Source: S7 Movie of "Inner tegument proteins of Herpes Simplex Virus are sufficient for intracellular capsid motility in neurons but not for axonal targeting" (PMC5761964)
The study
The authors infect epithelial cells and cultured dorsal root ganglion neurons from adult mice with herpes simplex virus 1 (HSV-1) mutants whose cytosolic capsids carry different inner tegument proteins (the protein layer next to the capsid), and examine capsid movement and targeting to axons.

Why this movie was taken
It is one of four movies of neuronal cell bodies, one each for the parental virus, ΔUL36, ΔUL37 and ΔUL20. Here the virus is HSV1(17+)Lox-CheVP26-ΔUL37, which makes no pUL37, an inner tegument protein. mCherry fused to the capsid protein VP26 marks capsids. Live spinning disk imaging at 37°C, 22 to 31 h after infection. Left: mCherry channel, inverted, so signal is dark. Right: coloured lines are automatic tracks of individual capsids, already drawn in the first frame; nuclear capsid fluorescence was removed before tracking. The printed clock runs from 0.00 to 44.80 s. Stated rate is 20 images per second, but only about half of the file's frames are distinct. Scale bar 5 µm.

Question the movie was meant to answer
How do capsids lacking pUL37 move in the neuronal cell body?

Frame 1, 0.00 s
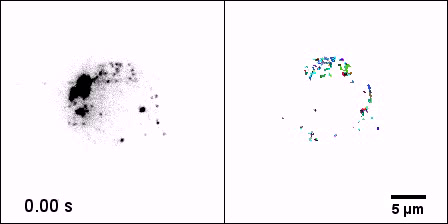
HSV-1 is at a late stage of infection in this sensory neuron's cell body. Progeny capsids are normally built and filled with DNA in the nucleus, cross both nuclear membranes, and reach the cytosol. There the inner tegument proteins pUL36 and pUL37 coat them. In a cell-free system, capsids exposing this layer bind dynein and kinesin, while capsids without tegument do not (PMC2900298); the layer also helps capsids reach membranes for secondary envelopment, and in neurons particles must be sorted into the axon. This virus makes no pUL37 but should still make pUL36, so the movie tests whether such capsids can still travel.

mCherry-VP26 shows two populations. The dense masses and surrounding haze probably lie in the nucleus, as capsid assembly sites or as aggregates of tagged VP26, which often contain few capsids (PMC3432071). Smaller puncta form an arc around the largest mass, consistent with cytosolic capsids that have left the nucleus, so egress seems to proceed without pUL37. The few larger, brighter spots could be capsid clusters, which form with ΔUL37 viruses in some cell types (PMC3066548), or nuclear sites.

The tracks, already summarising the recording, are mostly well under 1 µm and crowded in place. Their map sits about 1.6 µm away from the images; once this is allowed for, they follow the arc of puncta and leave the dense masses free, as expected if nuclear signal was removed. Short tracks suggest confined movement rather than long motor-driven runs, though capsids leaving focus or broken linking could also shorten them.

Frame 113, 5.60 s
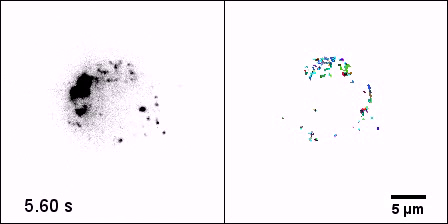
Capsids lacking pUL37 mostly stay almost where they are, but one makes a short excursion and comes back. A herpes capsid carried by kinesin or dynein in other studies moves at roughly 1 µm/s, so a sustained run would cross about 5 µm in this interval. In the short row opposite the nuclear mass, the mCherry-VP26 punctum nearest the crowded group shifts about 0.9 µm toward that group between 1.2 and 2.1 s, waits there, and from about 3.6 to 5.7 s slides back by just over 1 µm until it lies close to its neighbour. The outward step has the speed of a motor, but the return fits an elastic tether, stirring or a brief switch of motors equally well, and near 4 s two puncta are visible, so a second capsid may be involved. Another punctum beside this one is lost by about 4.2 s.

The two outermost puncta do not move, and the crowded group beside the large nuclear mass rearranges locally without streaming outward or toward the nucleus. The large bright spot hardly moves and does not break up.

The spot at the lower margin fades around 4 s and then recovers, and a small one beside the bright spot comes and goes. These are more likely capsids moving through the focal plane than arrivals or losses. Without the parental virus, the lack of runs cannot be assigned to missing pUL37.

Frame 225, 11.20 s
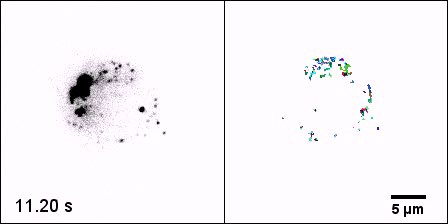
Capsids without pUL37 remain held in place. After 11 s, a sustained motor run at the speed cited earlier could nearly have crossed this cell body, yet the outermost mCherry-VP26 puncta opposite the nuclear mass keep their positions, the row that had been disturbed now only jitters, and the crowded group beside the mass reshuffles locally. A particle about 125 nm wide would diffuse micrometres in water over this time, so the cytoplasm, with its cytoskeleton and membranes, is probably caging these capsids, or they are tethered.

Below the smaller dense mass, two faint puncta come together at about 6.0 s into one bright punctum, which stays in place until 9.7 s and then pales by 10.3 s. As it pales it stretches to one side, and from about 10.5 s a weak punctum sits roughly 0.7 µm away. Two capsids probably met within one small pocket and then one shifted aside while the other moved out of focus; a second capsid rising into focus nearby would look much the same. The lower-margin spot dims and recovers again nearly in place, supporting movement through focus. Vertical motion therefore occurs, and these images cannot tell whether it is driven.

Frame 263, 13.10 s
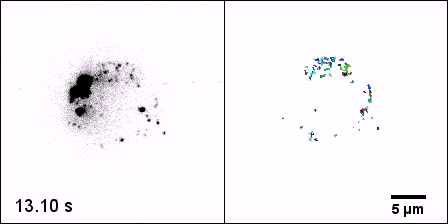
Most capsids lacking pUL37 remain caged, but two make short sideways shifts at about the same time. At the end of the crowded cytosolic group farthest from the nuclear mass, the outer mCherry-VP26 punctum of a pair moves about 0.7 µm toward its neighbour between 12.0 and 12.9 s. That speed would fit a brief motor-driven step along the nuclear edge, but a shove from moving organelles could look the same. Beside the large bright spot, another punctum slides about 0.8 µm toward that spot between 11.6 and 13.1 s, more slowly, at about 0.5 µm/s. Neither has yet gone on into a longer run.

Roughly 1 µm beyond the end of the crowded group, a further punctum grows out of a faint trace from 12.7 s and is distinct by 13.1 s, shifting no more than about 0.3 µm. It brightens in place, so a capsid entering focus is more likely than an arrival, and only a short track marks that place.

The large bright spot has no matching track and lies inside the ring of tracks, so it may be a nuclear assembly site as well as a cytosolic capsid cluster.

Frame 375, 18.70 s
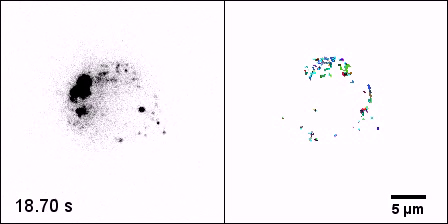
Capsids without pUL37 still do not travel; they jostle within small territories and drift in and out of focus. Over 5.6 s the two outermost mCherry-VP26 puncta opposite the nuclear mass keep their places. Between them and the large bright spot, the pair seen at 13.1 s opens into at least three puncta that reshuffle within about 1 µm. By 16 s one of them lies about 0.8 µm farther from the bright spot, a shift that took under a second if it is the same capsid, and it then stays put. Such a brief shift could be a motor step that failed to continue or a push from the moving cytoplasm.

The punctum that appeared beyond the crowded group at 13.1 s stays there until about 17.1 s without moving more than about 0.3 µm, is lost for half a second, and returns at the same place from 17.8 s. A caged or tethered capsid bobbing through focus explains this better than a fast arrival, and the possible driven step of the pair at the end of the group has no continuation.

Puncta in the crowded group have been about a fifth dimmer since 13 s, while those opposite changed much less. Such a local, rather abrupt change looks more like focus than bleaching, and it does not show that capsids left or came apart.

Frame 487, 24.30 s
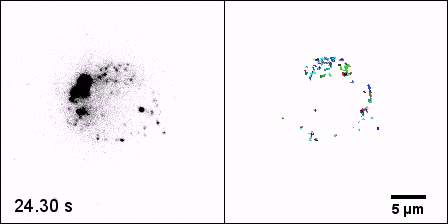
Capsids without pUL37 still stay in place, and the capsids that newly appear look like vertical visitors rather than travellers. At the lower edge of the cytosol, an mCherry-VP26 punctum about 3.5 µm from the established spot becomes visible near 22.2 s, then strengthens by 24.3 s while moving only about 0.2 µm, as expected for a caged or tethered capsid rising into focus. A second, fainter particle lies within half a micrometre of it at 24.1 to 24.3 s. Another punctum lay about 1.4 µm away, farther out, at 20.6 s and was gone by 21.2 s. It could be the same capsid pushed or briefly driven inward, but the gap between sightings leaves separate capsids equally possible, and the tracks there are short.

The established spot brightens while shifting only about 0.3 µm, the two outermost puncta hold their places, and the crowded group by the nuclear mass only rearranges.

Puncta in the crowded group remain about a quarter dimmer than during the first 12 s, whereas those opposite are nearly as bright as before. The contrast between the two groups points to a lasting local change of focus, perhaps with some bleaching, rather than loss of capsids.

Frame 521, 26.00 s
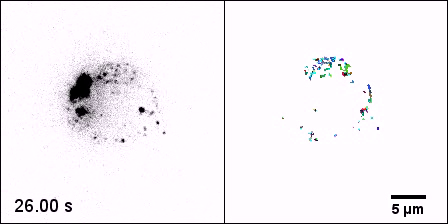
Capsids without pUL37 come into view and settle rather than run. Opposite the nuclear mass, between the short row of puncta and the crowded group, an mCherry-VP26 punctum appears at about 24.4 s roughly 1 µm beyond the row. It shifts by about 0.5 µm by 25.3 s and then hovers there, flickering. It may have left the row, but no connecting path is clear, so a capsid rising into focus is as likely.

At the lower edge of the cytosol, the punctum that had just risen into focus overlaps with its fainter companion from 24.4 to 24.6 s, and separates from it again by 24.8 s. The bright punctum ends only about 0.3 µm farther from the established spot, then stays there to 26.0 s without losing brightness. Because two particles overlapped, the small displacement cannot be read as a motor step; jostling of two capsids in one pocket explains it.

The established spot moves only about 0.1 µm and the two outermost puncta hold their places, so these were local events rather than drift of the whole cell. The crowded group still only jostles.

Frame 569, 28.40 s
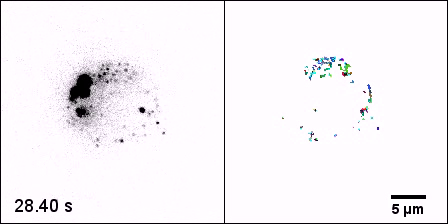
Capsids without pUL37 can shift independently of close neighbours but do not keep going. The punctum that had appeared beyond the row opposite the nuclear mass hovers within about 0.3 µm until 27.4 s, then moves about 0.6 µm inward by 28.3 s while the row beside it stays put. Its speed, near 0.7 µm/s, approaches that of motor transport, but the move ends at once, so any motor engagement did not become a run; a push or recoil on a tether would look the same.

At the lower edge of the cytosol, the punctum that had stopped by 26.0 s drifts about 0.3 µm back toward the established spot by 27.2 s, lengthening, and then appears as two mCherry-VP26 puncta about 0.5 µm apart by 27.6 s. By 28.4 s they are roughly 0.7 µm apart. Two particles probably lay too close to resolve and then moved apart, although a second capsid rising into focus beside the first could look the same.

The established spot and the two outermost puncta shift by at most about 0.2 µm, and the crowded group only rearranges.

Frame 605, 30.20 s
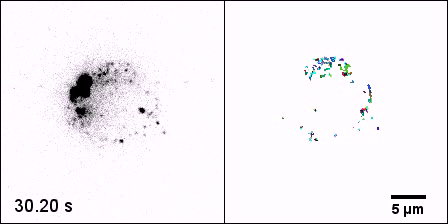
Capsids without pUL37 remain confined. The mCherry-VP26 punctum that had just moved inward from the row opposite the nuclear mass stops there and shifts by no more than about 0.2 µm over the whole interval, so its move was a single short step.

At the lower edge of the cytosol, the two puncta that had separated stay roughly 0.7 to 1 µm apart until about 29.6 s, when the outer one fades. The inner one shifts about 0.6 µm between 29.0 and 29.8 s, toward the established spot, then stops and pales. From about 29.0 s, another faint punctum sits roughly 1 µm from it on that same side. The outer capsid was still visible when this one appeared, so it is more likely a further capsid rising into focus. The inner capsid's move, near 0.7 µm/s, could again be a brief motor step or a push; it did not become a run.

The established spot and the two outermost puncta hold position, and the crowded group beside the nuclear mass still only reshuffles. Caging or tethering with occasional short shifts remains the simplest explanation, though vertical driven motion would be missed.

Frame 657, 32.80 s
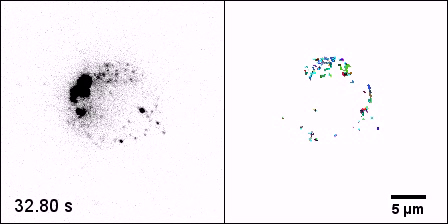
Capsids lacking pUL37 still do not travel. The mCherry-VP26 punctum that had moved inward from the row opposite the nuclear mass stays within about 0.3 µm until 31.1 s and is lost by 31.3 s without a lateral path, probably out of focus. Its short excursion therefore ended near where it stopped.

The lower edge of the cytosol gives a case of apparent blinking in place. A faint punctum roughly 3 µm from the established spot is visible at 30.6, 31.5 and 32.4 s, but pale or indistinct between these times and at 32.8 s. It returns within about 0.3 µm of the same place. One caged or tethered capsid bobbing through focus explains this more simply than several capsids arriving at one site, although its faintness leaves some doubt.

The established spot and the two outermost puncta stay within about 0.1 µm, so the cell itself is steady. The capsids' persistent confinement is therefore not caused by drift or loss of the whole focal plane.

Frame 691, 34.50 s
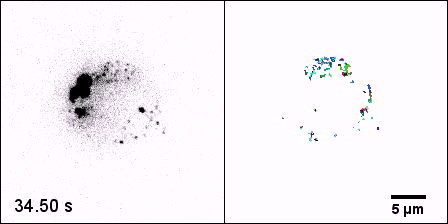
Capsids lacking pUL37 continue to jostle in place, with no run in any direction. The established spot at the lower edge of the cytosol shifts by no more than about 0.2 µm and keeps its brightness, and the two outermost mCherry-VP26 puncta hold their places. Its neighbour about 2 µm away wanders within about 0.4 µm.

The faint punctum about 3 µm from the established spot, on the side toward the smaller dense mass, stands out at 34.0 and 34.2 s but is indistinct at 33.6 and 34.5 s. It lies close to the site that blinked before 32.8 s. With no visible lateral path, a capsid passing through focus is the likeliest explanation.

Next to the large nuclear mass, a short, irregular row of puncta keeps its arrangement; its outermost bright member has been at nearly the same place since the start of the recording. These capsids could be held along a filament or membrane, or packed beside the nuclear envelope, and nothing visibly travels along the row.

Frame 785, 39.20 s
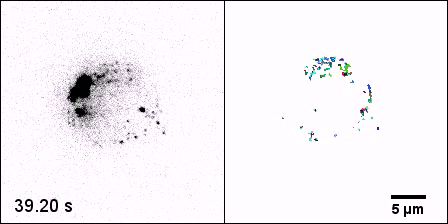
Capsids lacking pUL37 are still held in place, and a site in the lower cytosol again shows a capsid coming and going without travelling. A little over 3 µm from the established spot, toward the smaller dense mass, an mCherry-VP26 punctum is visible at 36.0 s, is brightest at about 37.2 to 37.4 s, and is lost after 38.3 s, wandering by only about 0.4 µm. Puncta were also near this site between 30.6 and 34.4 s. This fits one caged or tethered capsid bobbing through focus, although different capsids visiting the same pocket remain possible, and a second punctum shows about 0.7 µm nearer the spot at 36.8 s.

The established spot and the two outermost puncta move by no more than about 0.1 µm. The established spot's neighbour wobbles and more than doubles in brightness by about 38 s, probably by settling into focus.

Beside the large nuclear mass, the short row does not extend outward. Its members dim by 39.2 s but remain distinguishable at the same places. This gives no support for transport along a filament, though it cannot exclude attachment to one.

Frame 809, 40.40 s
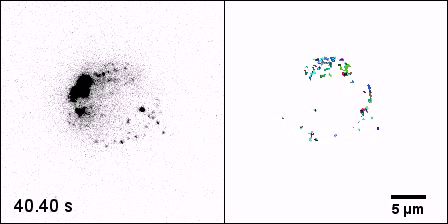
Capsids without pUL37 remain mostly confined, with one faint exception in the lower cytosol. There an mCherry-VP26 punctum appears at 39.2 s, about 0.7 µm from another faint one that stays put, and moves about 1 µm toward the established spot by 40.4 s. Its average speed, near 0.9 µm/s, would fit a short motor-driven move. It is faint, however, and advances unevenly, so a push, or a handover between two capsids, could give the same picture. By 40.4 s it lies roughly 2.2 µm from the established spot and about 1.7 µm from the stationary one. At least two particles therefore occupy this neighbourhood, which weakens the idea of a single bobbing capsid.

Between the lower edge and the large bright spot, another punctum fades after 39.2 s and is distinct again at 40.2 s within about 0.2 µm, probably passing through focus. The established spot and the two outermost puncta stay put.

Beside the large nuclear mass, the short row brightens again in the same place. No punctum visibly advances along it, so these capsids may be held near a filament or membrane.

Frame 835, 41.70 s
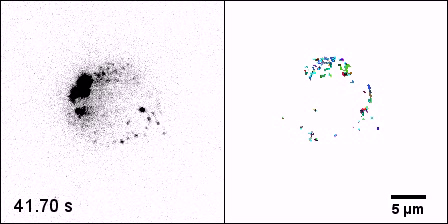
Capsids lacking pUL37 remain caged, and the faint one that had moved in the lower cytosol does not go on. The two mCherry-VP26 puncta seen there at 40.4 s, roughly 2 and 4 µm from the established spot, lose definition: the nearer, mobile one stays within about 0.2 µm and is gone by 40.8 s, and only a weak trace remains at the farther site at 41.7 s. The short advance before 40.4 s therefore did not become a run that could be followed. A dim punctum about 1 µm from the spot on the same side keeps its place throughout, so it is not the mobile capsid arriving.

On the spot's other side, a capsid between it and its neighbour moves only about 0.3 µm. Near the large bright spot, one of the paired puncta becomes distinct by 41.7 s, perhaps after a half-micrometre shift, which fits local stirring.

The outermost puncta stay put. The row beside the nuclear mass also keeps its place and brightness, as expected for capsids that are held there.

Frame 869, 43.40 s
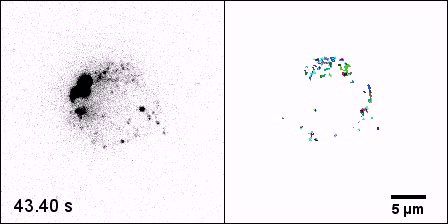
Capsids lacking pUL37 still hold their territories, and faint ones fade and return where they were instead of moving on. In the lower cytosol, about 2.6 µm from the established spot toward the side below the smaller dense mass, an mCherry-VP26 punctum is faint from about 42.3 s, hard to find at 43.1 s and clear at 43.4 s within about 0.3 µm. It lies near where the mobile capsid was last seen before 40.8 s, so it could be that capsid coming back into focus, although a different particle could share the pocket. Caging or a tether remains the simplest reading.

Closer to the smaller mass, two small puncta keep their places within about 0.2 µm throughout. They may be slow or held capsids in, over or beneath the nucleus; their persistence makes noise unlikely.

The established spot's neighbour, steady to 42.8 s, fades by 43.1 s with no lateral path. The spot itself and the outermost puncta shift by no more than about 0.1 µm, and the crowded group only reshuffles, so no run has begun.

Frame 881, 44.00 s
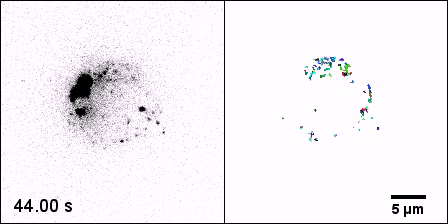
Capsids without pUL37 stay in their territories. A sustained motor run would cover only about 0.6 µm in this 0.6 s interval, so the stillness here adds little by itself, but it continues the pattern of the preceding 43 s. The established mCherry-VP26 spot and the two outermost puncta move by no more than about 0.1 to 0.2 µm.

In the lower cytosol, the punctum that was clear at 43.4 s dims steadily in place and is barely visible by 44.0 s, with no lateral path, as expected for a capsid bobbing out of focus. Conversely, the established spot's neighbour, lost by 43.1 s, is faintly distinct again close to its old place. The small companion about 0.8 µm from the spot, seen there at 41.7 s and dim near 43 s, is clearer by 43.8 to 44.0 s without any visible approach, so it is probably the same held capsid returning to focus.

Beside the large nuclear mass, a short row of puncta holds its place without extending outward, consistent with caging or attachment.

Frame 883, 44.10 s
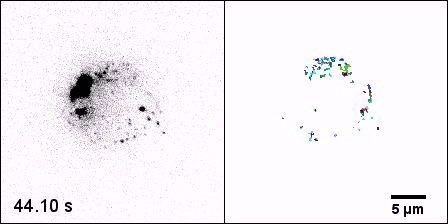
Capsids without pUL37 show no resolvable travel in this 0.1 s. Even a capsid on a motor would advance only about 0.1 µm, so the interval cannot by itself separate caging from transport. The established mCherry-VP26 spot at the lower edge and its small companion stay within about 0.1 µm, and the companion brightens, favouring a real capsid there over noise.

Its farther neighbour sharpens and appears about 0.2 µm closer to the spot. A shift that small on a faint punctum is most likely jostling, a focus change or position error.

In the lower cytosol, a dim trace still marks the place where a punctum was clear at 43.4 s, so that capsid has not left.

Beside the large nuclear mass, the row keeps its puncta in the same places and at the same brightness. This fits capsids held there, without showing whether they are attached to a filament or membrane.

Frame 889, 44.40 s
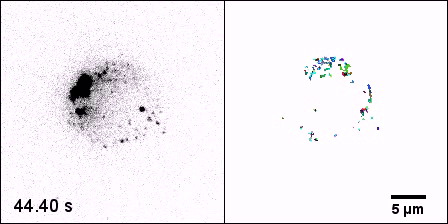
Capsids without pUL37 still make no run, and the one clear change is an mCherry-VP26 punctum returning to view in place. In the lower cytosol, about 2.5 µm from the established spot, it brightens by 44.2 s and stays within about 0.1 µm until 44.4 s. This is the place where a punctum was clear at 43.4 s and had dimmed to a trace by 44.0 to 44.1 s, so the same capsid has most likely bobbed out of focus and back within a second. A caged or tethered capsid would behave this way; a traveller would not be expected to reappear on the same spot.

The established spot's neighbour, which had seemed to approach it, is back by about 0.2 µm and then stays there. That supports jostling or position error over a directed step. Next to the large bright spot, a compact punctum spreads and pales in place, as expected for a capsid leaving focus. The two outermost puncta and the row beside the nuclear mass hold their positions, consistent with continued caging or tethering.

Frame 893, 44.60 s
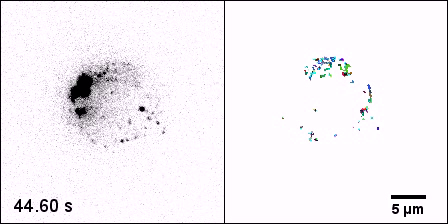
Capsids without pUL37 stay in place over this 0.2 s, too short for a motor run to show more than about 0.2 µm. The main change is a reversal: the mCherry-VP26 punctum that brightened by 44.2 s in the lower cytosol, about 2.5 µm from the established spot, dims through 44.5 s and is only a weak trace at 44.6 s, still within about 0.2 µm. It had gone through the same cycle between 43.4 and 44.1 s. Repeated fading and return at one place, without a lateral path, fits a caged or tethered capsid bobbing through focus.

Next to the large bright spot, the punctum that had spread is compact again, so it had not left. A tiny punctum holds still in the track-free, presumably nuclear region; it has been faintly present there for many seconds, so it is probably a real particle, possibly a nuclear capsid, rather than noise. The established spot, its companion and the row beside the nuclear mass keep their positions.

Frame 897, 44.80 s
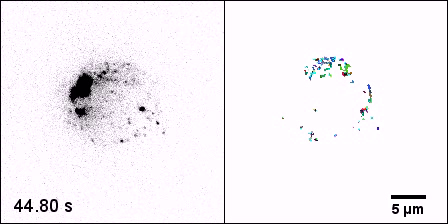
Capsids without pUL37 end the recording confined, and the last 0.2 s brings only changes of focus. The companion about 0.8 µm from the established mCherry-VP26 spot, distinct since 43.8 s, dims by half in place. The compact punctum beside the large bright spot pales again. Around the established spot's farther neighbour, two faint puncta lie within about 1.4 µm, with no visible approach. The spot itself, the two outermost puncta and the row beside the nuclear mass hold position, and so does the tiny particle in the track-free region.

Over nearly 45 s, no capsid could be followed through a sustained run. A few moved about 0.6 to 1.1 µm at up to roughly 1 µm/s and then stopped, turned back or were lost from view. That fits brief or failed motor engagement, or pushes from the cytoplasm, with caging or tethering to membranes, filaments or other capsids in between. It would be expected if pUL37 helps the tegument recruit transport machinery, but vertical runs could be missed, and only the parental and other mutant movies can help assign the confinement to missing pUL37.

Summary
HSV-1 capsids normally leave the nucleus, acquire inner tegument, and use it to engage microtubule motors and reach membranes for envelopment. In this neuron, the virus makes no pUL37. mCherry-VP26 marks probable nuclear assembly sites or aggregates and an arc of probably cytosolic puncta, suggesting that egress still occurred.

Those capsids stayed confined from 0 to 44.8 s. The lower-edge spot and two outermost puncta held nearly fixed places, the outermost two within about 0.2 µm, while the crowded group beside the large nuclear mass reshuffled locally. A few puncta made short shifts of about 0.6 to 1.1 µm: one in the row opposite the nuclear mass went out at 1.2–2.1 s and came back by 5.7 s, others moved near 12–13 s, at 27.4–28.3 s and at 29.0–29.8 s, and a faint one moved at 39.2–40.4 s. None was seen to continue. Faint puncta repeatedly dimmed and returned in place (12.7–18.7 s and 42.3–44.6 s), probably crossing the focal plane.

The track map is displaced from the images by about 1.6 µm. Allowing for this, it follows the arc of puncta, and the persistent spots match dot-like tracks.

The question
Capsids lacking pUL37 mostly jostle in place, with occasional shifts of up to about 1 µm and no sustained run that I could follow. A motor-driven capsid at about 1 µm/s could have crossed this roughly 14 µm cell about three times. The largest net shift found in any 2 s was about 1.2 µm, and the short tracks agree. In the companion movies, followed in the same way, a parental capsid advanced about 2 µm in 1 s, and the parental and ΔUL20 maps contain lines of several micrometres along the cell edge, whereas the ΔUL36 map is mostly short tracks like this one.

The movie therefore answers the descriptive question clearly for bright, in-focus capsids, but only partly overall. Faint or crowded capsids cannot always be followed, and vertical runs could be missed. The comparison fits a need for the inner tegument in transport, but with one cell per virus it cannot prove that missing pUL37 causes the confinement.

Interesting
1. Some capsids stay fixed while neighbours shift by up to 1 µm and stop or return (1.2–5.7 s, 27.4–28.3 s). This could reflect tethered versus merely caged particles, or brief motor contacts that fail. Confidence is high for the difference in behaviour, low for the cause. Fast volumetric tracking, with microtubule or actin disruption and ATP depletion, would test it.

2. A short row of puncta beside the large nuclear mass persists; its bright outer member stays within about half a micrometre from start to end, dimming near 39 s and recovering. Capsids may be held along a filament or membrane, or packed at the nuclear edge. Confidence is high for persistence, low for the cause. Imaging with tubulin and membrane markers, followed by correlative electron microscopy, would test it.

3. The large bright spot is compact, nearly immobile and has no matching track, even allowing for the map's displacement. It may be a nuclear assembly site, or a cytosolic capsid cluster excluded from tracking. Confidence is high for its persistence, low for its identity. A nuclear envelope marker and electron microscopy would separate these, and restoring pUL37 would test whether a cytosolic cluster depends on its absence.

